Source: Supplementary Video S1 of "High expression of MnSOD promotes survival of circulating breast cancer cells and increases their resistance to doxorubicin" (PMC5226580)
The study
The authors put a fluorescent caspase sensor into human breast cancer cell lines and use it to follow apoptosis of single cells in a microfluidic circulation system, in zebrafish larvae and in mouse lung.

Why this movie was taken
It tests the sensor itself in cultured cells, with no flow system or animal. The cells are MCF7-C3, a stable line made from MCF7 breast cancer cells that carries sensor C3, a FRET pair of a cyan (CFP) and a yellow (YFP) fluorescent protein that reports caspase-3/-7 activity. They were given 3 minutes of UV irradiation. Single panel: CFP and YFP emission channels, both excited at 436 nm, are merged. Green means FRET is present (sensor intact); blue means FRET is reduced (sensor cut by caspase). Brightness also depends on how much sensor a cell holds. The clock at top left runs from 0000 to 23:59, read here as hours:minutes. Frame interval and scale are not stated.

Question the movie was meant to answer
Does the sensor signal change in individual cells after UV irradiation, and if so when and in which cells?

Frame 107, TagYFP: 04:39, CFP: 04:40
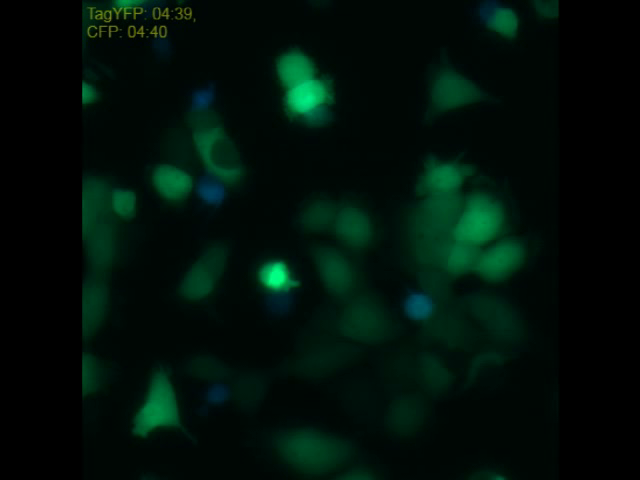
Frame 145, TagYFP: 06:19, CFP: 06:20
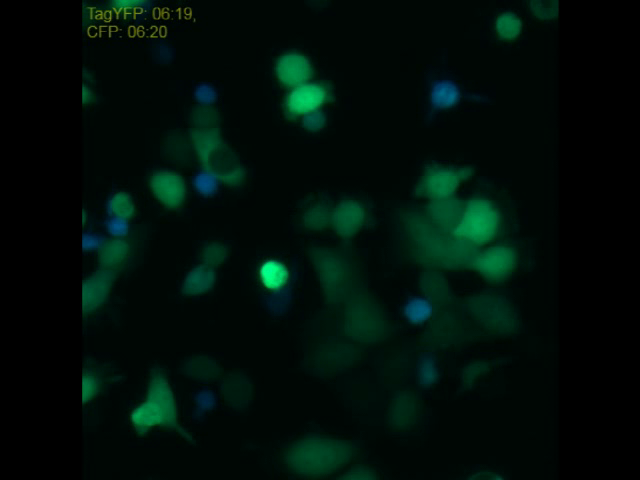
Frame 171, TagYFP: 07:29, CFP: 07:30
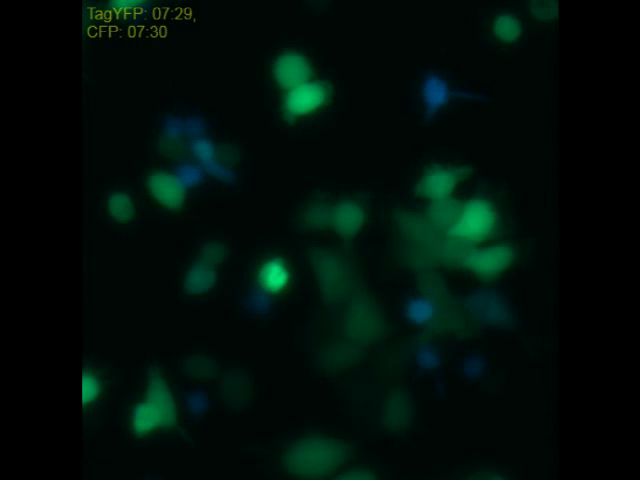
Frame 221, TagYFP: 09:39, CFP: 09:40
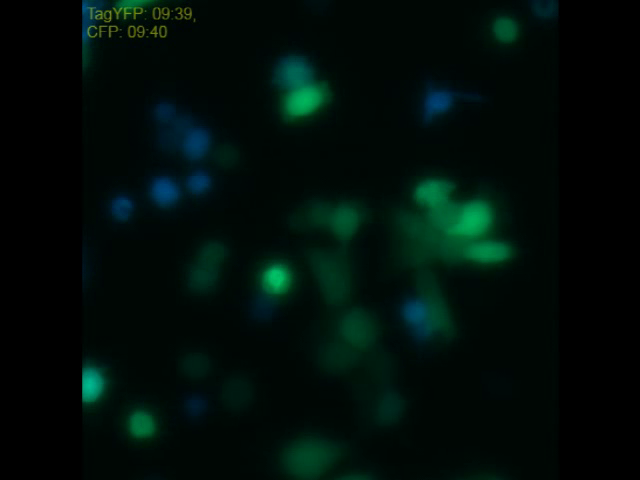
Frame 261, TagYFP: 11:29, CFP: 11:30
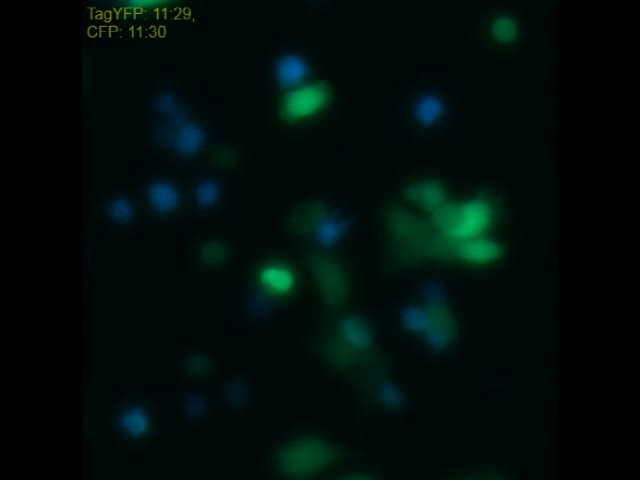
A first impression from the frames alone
Several cells lose only part of their FRET, hold that level for hours, then vanish without a full switch. Seen: most cells cross from intact to FRET-poor in 10-60 minutes, but these stop at roughly a quarter to a half of the full change and stay there for about one to six hours or longer. The isolated bottom cell rounds into a smooth sphere with its signal unchanged, so overlap cannot explain that case. Known: executioner caspases usually cut their substrates quickly and almost completely, and XIAP can restrain them. Inference: there may be a third outcome of restrained or transient caspase activity ending in detachment or non-apoptotic death. Acid or ionic quenching of YFP is the main rival.

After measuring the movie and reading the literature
Some UV-hit cells stop partway through sensor change
After UV, 3 of 10 hand-picked tracked breast cancer cells (plus 2 weaker cases) lost only about a third to 60% of the usual caspase-sensor signal change, held that level for about 3 to 9 hours, and then disappeared from view without finishing; whether caspase caused this was not tested.

No test of cause can be run on this movie: there is no uncleavable sensor, inhibitor, pH reporter or untreated field. What follows is an observation on a few cells.

I rebuilt the YFP/CFP ratio from the green and blue channels. The paper's supplementary plot appears to use two cells of this movie, and my traces reproduce both. Five hand-picked cells that switch fully fall from about 0.9 to 0.26-0.29 in 0.2-1 h.

Of ten cells measured, three clearly stop partway. The isolated bottom cell drops from 0.91 to 0.70 near 17 h and stays flat for 5 h while it rounds. A dim lower-left cell settles at 0.52 for 7.5 h in the fit. The lower left-centre cell sits near 0.62 for over 3 h, drifting slightly down. The left-edge cell (0.59) is flat for 1.5 h and clipped by the border; the cluster cell (0.70) holds about 1 h beside a green neighbour. None of the five reaches the switched level before it disappears, three of them visibly as blurred ghosts.

Brightness, neighbours and focus do not explain the bottom cell. But several results cut the other way. Two further dim intermediates were found: one later switched fully, one persisted to the end. Four of the five partial cells change more slowly than every switcher. As the bottom cell's ratio fell, summed green in a large box dropped about 24% with blue flat, whereas a smaller disc gave green unchanged and blue up 28%. The cell lay at the frame edge, so neither sum decides between cleavage and quenching of YFP.

My best explanation, about even odds, is executioner-caspase cleavage that stops after about 20-45% of the sensor. MCF7 is known to lack caspase-3, so caspase-7 acts without that feedback, and XIAP, the apoptosome timer or partial mitochondrial release could hold it short. All of that is inference. YFP quenching in an altered cytoplasm is the main rival at about 0.3. The first reader's non-apoptotic death has no direct evidence either way.

The paper scores cells in two classes and does not mention these cells; it plots one partial fall, in another line, without comment. The nearest paper I opened predicts by simulation that cleavage can stop short. The classic single-cell studies were not available to me and may already show it. I call this a new case of a known kind, on three clear cells.

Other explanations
1. YFP quenching by acid or ions, or other change in cell conditions (about 0.3). For: would be uniform and stable; the slower onset and E's early green loss with flat blue fit it. Against, weakly: in a 22-px disc E's summed blue rises 28% with green unchanged, but the edge position makes both E sums unreliable, and quenched YFP can also brighten the donor. Rounding itself does not shift the ratio: cell (504,28) stayed near 0.87 for at least 8 h while round, then switched to 0.26.

2. Overlap or bleed-through (about 0.05 for E and B, 0.15 for A, 0.3 for C). It occurs in this movie: Cell 2's dip coincides with a bluish neighbour. E is isolated.

3. Slow progression cut short by loss of the cell. Not supported for E and D2 (0.002-0.004/h). Open for A (-0.016/h), B and C, and (224,156) did later complete.

4. Dim-signal error. Unlikely for A, B, E. D2's baseline is noisy (0.84), though a similarly dim neighbour reads 0.29.

5. Sensor fraction that caspase cannot reach (about 0.05).

6. Non-caspase protease or non-apoptotic death (about 0.05). Untestable here.

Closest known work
Nearest paper opened: PMC7493894. Systems model in which XIAP and the apoptosome timer can keep caspase-3 substrate cleavage at or below 25% after full or partial MOMP. Same: executioner cleavage that stops short. Differs: simulation trained on HeLa data, caspase-3 cells. Left as new: only the observation of intermediate ratio plateaus in 3 (up to 5) UV-treated MCF7 cells, cause untested.

Rehm 2006 (PMC1570423, not opened; seen as reference 21 in PMC2831829) and Albeck 2008 (tried as PMC2592357, unavailable): recalled as showing submaximal cleavage when XIAP is raised; leads only, and they may well already cover this.

PMC2831829 (opened): spatial caspase model; passages read show no partial plateaus.
PMC3103529 (opened): MCF7 SCAT3 ratio imaging; no stable intermediates in the passages read.
PMC9729311 (opened): five distinct single-cell caspase response patterns; the figure was not seen, so a match is not excluded.
PMC8884137 (opened): same C3 sensor, counts of apoptotic cells.
PMC9018395 (abstract only): survival with low caspase activation after minority MOMP.

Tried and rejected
First automatic tracks of the upper pair cell and of C jumped to brighter neighbours; redone in a check. Field-wide linking gave the two further dim intermediates that speak against a fixed outcome; the rest were short transits, cluster or edge objects. Donor brightening as an argument against YFP quenching was dropped: the disc and box sums of E disagree. A claim that all partial cells detach was dropped: ghosts are seen in 3 of 5, and several fully blue cells also leave.

